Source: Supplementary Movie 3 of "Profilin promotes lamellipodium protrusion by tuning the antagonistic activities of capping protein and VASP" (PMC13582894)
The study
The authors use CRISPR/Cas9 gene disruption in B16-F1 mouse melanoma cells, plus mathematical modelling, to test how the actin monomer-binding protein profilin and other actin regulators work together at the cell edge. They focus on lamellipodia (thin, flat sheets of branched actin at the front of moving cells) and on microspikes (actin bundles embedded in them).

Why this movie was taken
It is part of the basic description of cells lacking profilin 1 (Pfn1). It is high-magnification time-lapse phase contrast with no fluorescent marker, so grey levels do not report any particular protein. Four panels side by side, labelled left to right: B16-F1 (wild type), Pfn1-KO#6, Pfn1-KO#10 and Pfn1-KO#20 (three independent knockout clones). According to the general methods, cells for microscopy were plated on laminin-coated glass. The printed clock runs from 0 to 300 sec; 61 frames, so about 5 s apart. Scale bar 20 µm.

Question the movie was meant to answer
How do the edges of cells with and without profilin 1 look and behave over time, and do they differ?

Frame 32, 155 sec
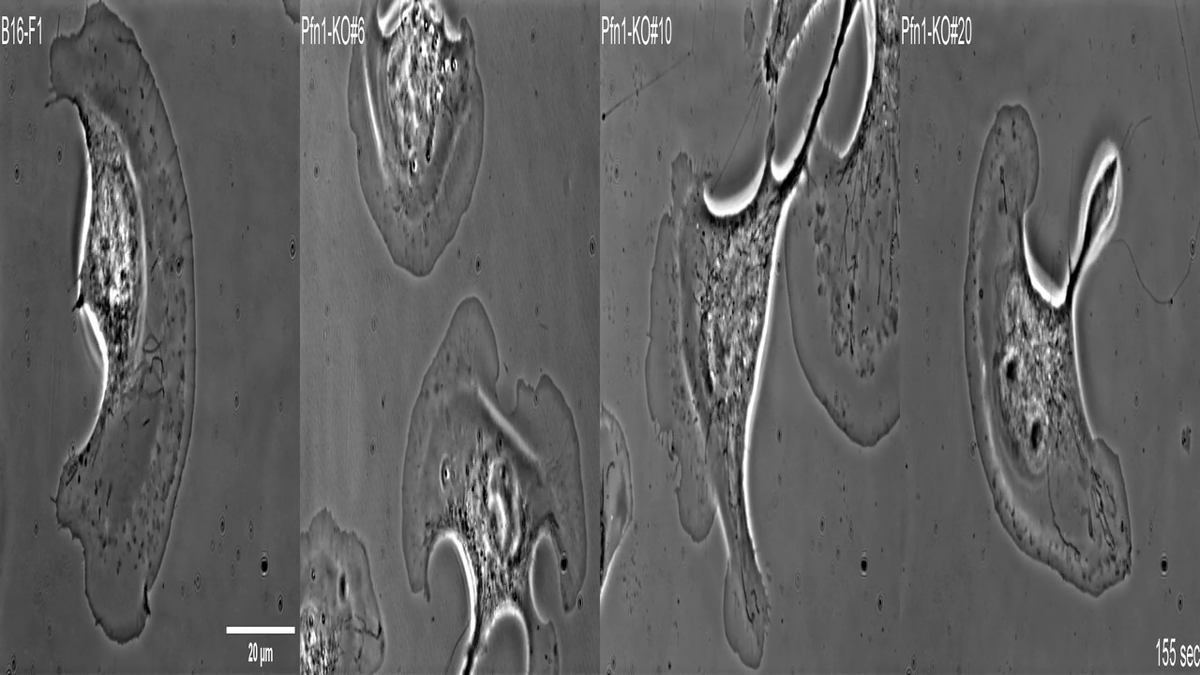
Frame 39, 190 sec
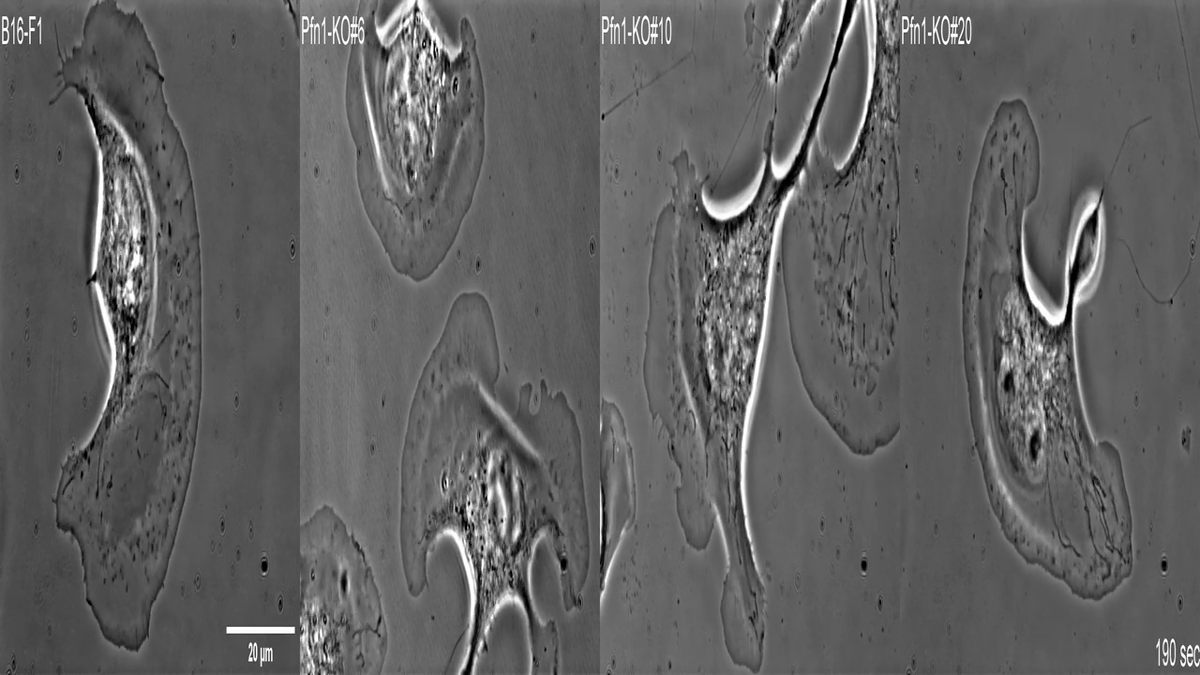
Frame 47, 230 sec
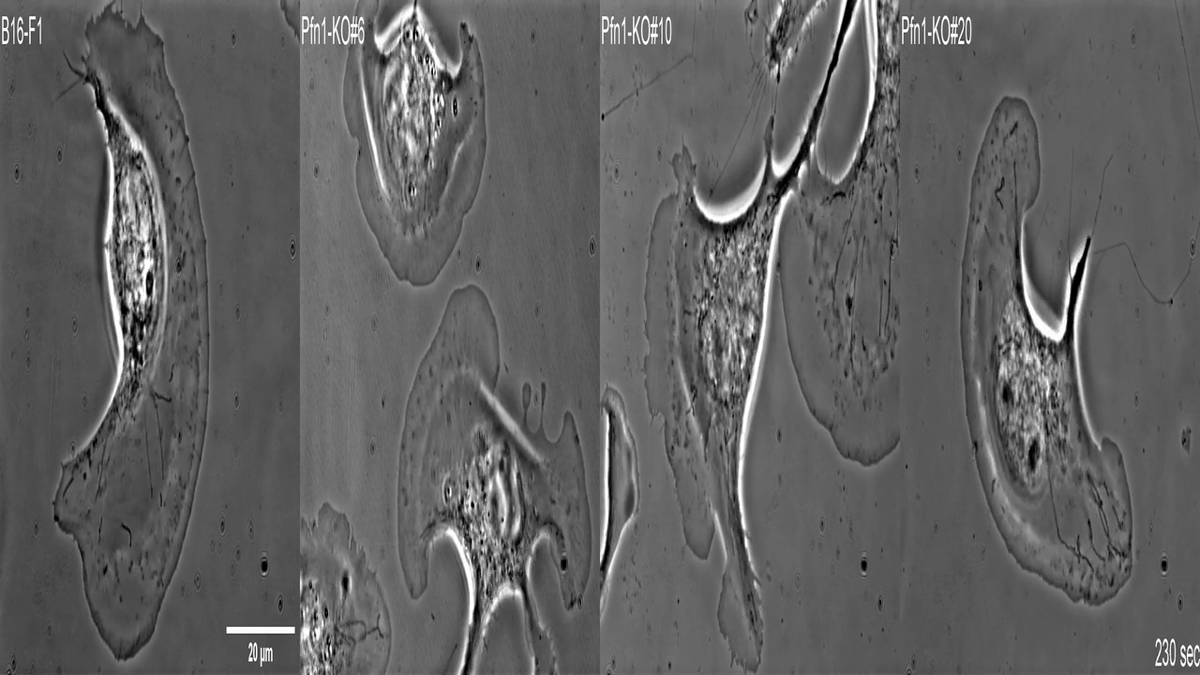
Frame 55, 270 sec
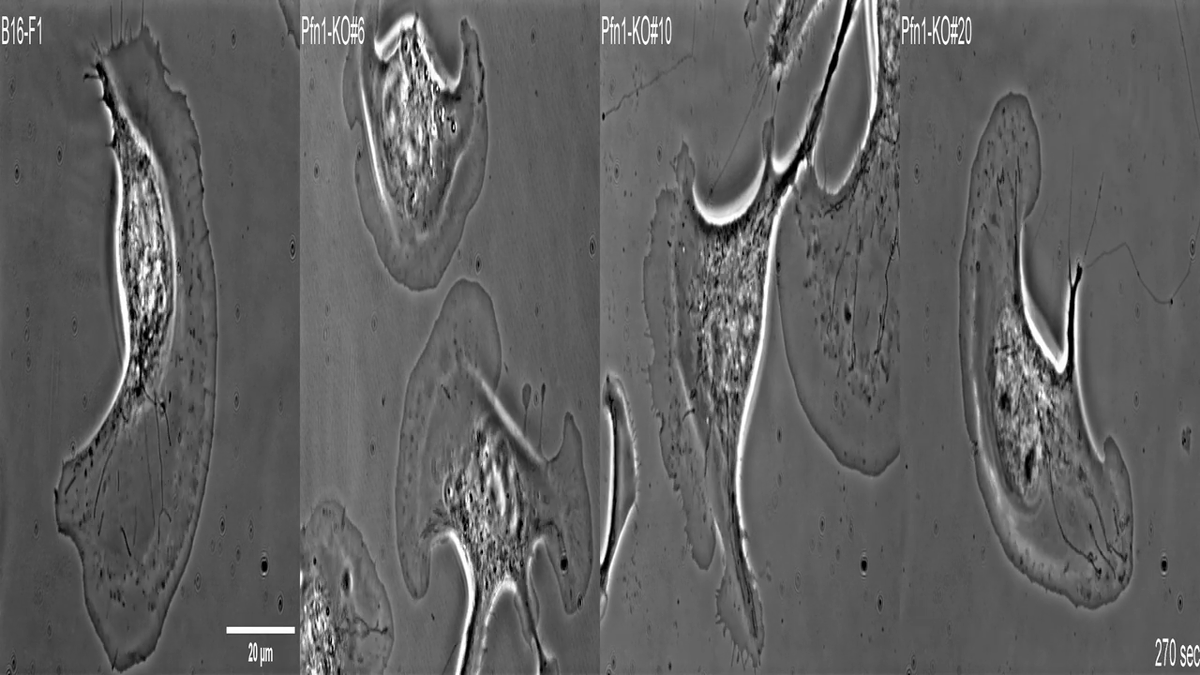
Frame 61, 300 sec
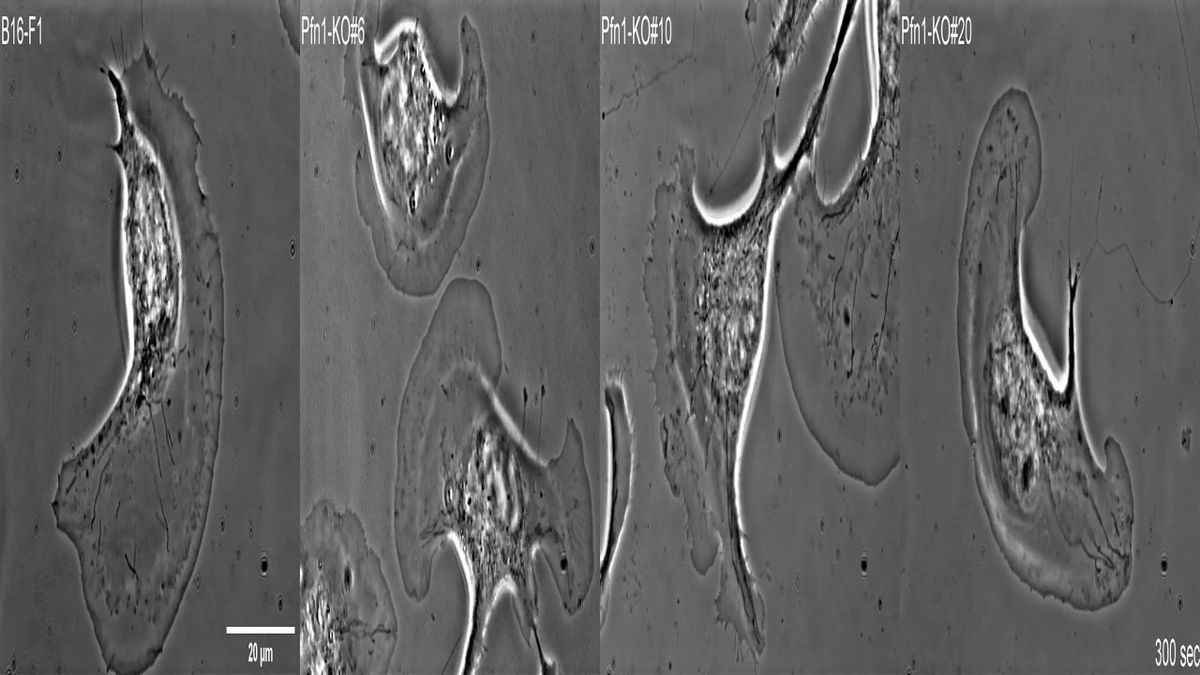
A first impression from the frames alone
A second edge disturbance starts at the opposite end and travels the same way, at about the same speed, as the earlier fold. Seen: as the first fold finishes at the lower end (about 170-190 s), a small dark point appears on the upper front (about 185-190 s). It, or the boundary that replaces it, lies progressively farther down the front until 300 s, leaving a toothed, lagging edge behind. A rough correction for the sideways squeeze gives about 8-10 µm/min along the edge, close to the roughly 10 µm/min noted for the fold. Uncertain: the dark point may not be the same structure as the later toothed step. Inference: disturbances may run preferentially one way along the sheet, through a directional bias in barbed-end orientation, membrane tension or Rac/WAVE activity. The two differ in outcome: the fold left a fast-advancing edge behind it, the second leaves a lagging one. The notes treat them as unrelated.

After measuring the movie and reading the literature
Tilted actin bundles slide along a melanoma cell's edge
In one normal melanoma cell, a second edge disturbance does run the same way as an earlier fold at a roughly similar average speed, but it looks more like a stop-and-go series of tilted microspikes than a second fold, and another normal cell shows edge features running in both directions.

The proposal was that one wild-type B16-F1 cell repeats an edge disturbance, same direction and speed, and so that the sheet has a preferred direction. The cause cannot be tested here: the movie has no marker, and direction would need many cells.

I traced the leading edge in all 61 frames and mapped its velocity. The earlier fold is a clean positive control: one unbroken diagonal, 9.5-10 µm/min along the edge. A second track exists: a locally protruding shoulder moving the same way at about 8 µm/min, about three times stronger than undisturbed edge. So 2 of 2 events in this one cell share a direction. Absolute speeds carry about 20% uncertainty because the panel is stretched about threefold vertically.

Seen enlarged and unsqueezed, the second event is not a second fold. A tilted dark bundle is visible at 165 s; its tip slides along the edge and by about 215-220 s bends into it. A neighbouring microspike, already there, thickens, projects, stays nearly still from 235 to 255 s and buckles; a further bundle is then prominent. The shoulder starts at the top by 100-130 s, before the fold has finished.

Whether slowing travels is mixed. First slowing times come in blocks, and the shear-stack that found the fold strongly gives only a weak peak near 8.5 µm/min. But two other scans find a slow zone moving down at 6.5-7.5 µm/min in 92-96% of frames. An edge wave that sweeps the bundles along is therefore a real rival, about 30%.

The directional bias is not supported. Two events agree by chance half the time. Nearby microspikes drifted the opposite way. One other wild-type cell, in Movie 4, shows tracks running both ways and meeting at about 240 s; EGFP-actin there shows oblique bundles at the edge. A Movie 6 cell has a weaker track.

My preferred reading, about 60%, is ordinary sideways drift and buckling of microspikes on a flank starting to withdraw. That the dark bundles are actin, and that they cause the slowing, is inferred.

I found no mention in the parts of the source paper I read, including Suppl. Fig. 6; main figure images could not be opened. The nearest paper reports lateral filopodia moving one way or converging in the same cell line on laminin (PMC2910478); drifting, pausing and buckling bundles are known in fibroblasts (PMC7296148). What is left is a possible bundle-to-bundle relay, resting on one event in one cell.

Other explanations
1. A lateral protrusion or retraction wave that sweeps the bundles along, about 30%. For: ridge above controls in 83-94% of frames and a downward trough in two scans. Against: block-like first slowing times, weak shear-stack peak, stationary bundle.
2. One cell-wide directional bias (barbed ends, tension, Rac/WAVE), as the first reader proposed, about 5%. For: 2 of 2 events in one cell go the same way, about 8 versus 10 µm/min. Against: two events agree half the time by chance; different structures; microspikes there drift the other way; Movie 4 has both directions in one cell. The needed test, direction in many cells, could not be run.
3. Geometry alone (features carried outward along the edge normal): disfavoured, since that carries features upward in the upper front, as the microspikes do, while the disturbance runs down.
4. Image artefact: disfavoured. Frame differences show no jumps and undisturbed edge gives only 0.37-0.49 in the same scan. Vertical stretch alters speeds, not the existence of the track.

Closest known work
Nearest: PMC2910478 (opened by passages). Same cell line, B16-F1, on laminin or fibronectin: stationary filopodia start to project beyond the edge, then lateral ones move along the lamellipodium, in some cells all one way, in others converging from both sides. Differs: fluorescence at 30 s intervals; no edge-velocity map linking slowing to bundles in the passages read. What is left as new: only the possible hand-over from bundle to bundle with slowing behind it (1 event).
PMC7296148 (opened by passages): lateral drift, collision, stationary elongation, thinning and buckling of actin bundles, with circular phase-contrast kymographs. Differs: disk-shaped fibroblasts on printed patterns.
PMC3914813 (opened by passages): model paper citing lateral membrane waves in spreading cells and bulges travelling along lamellipodia (V-state). Differs: theory, other cells.
PMC3305346 (abstract only): Dictyostelium curvature waves at about 35 µm/min.

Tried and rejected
Guided tracking of the darkest edge point: its window followed a predicted line, so its slope is biased and was not used for speed. A lag map from extrapolated edge positions drifted over the whole upper front and could not time the disturbance. First Movie 4 segmentation jumped to a neighbouring cell; a constrained trace replaced it. In that version the Movie 3 and Movie 6 traces are poor in early frames, so early windows were not relied on. The dust anisotropy of 2.4 was replaced by about 3.1; with 2.37 the late ridge gives 5 µm/min and the 130-225 s ridge 6, so sub-interval speeds vary. Pfn1-KO#6 and #10 edges were viewed in part (#6) but not traced.

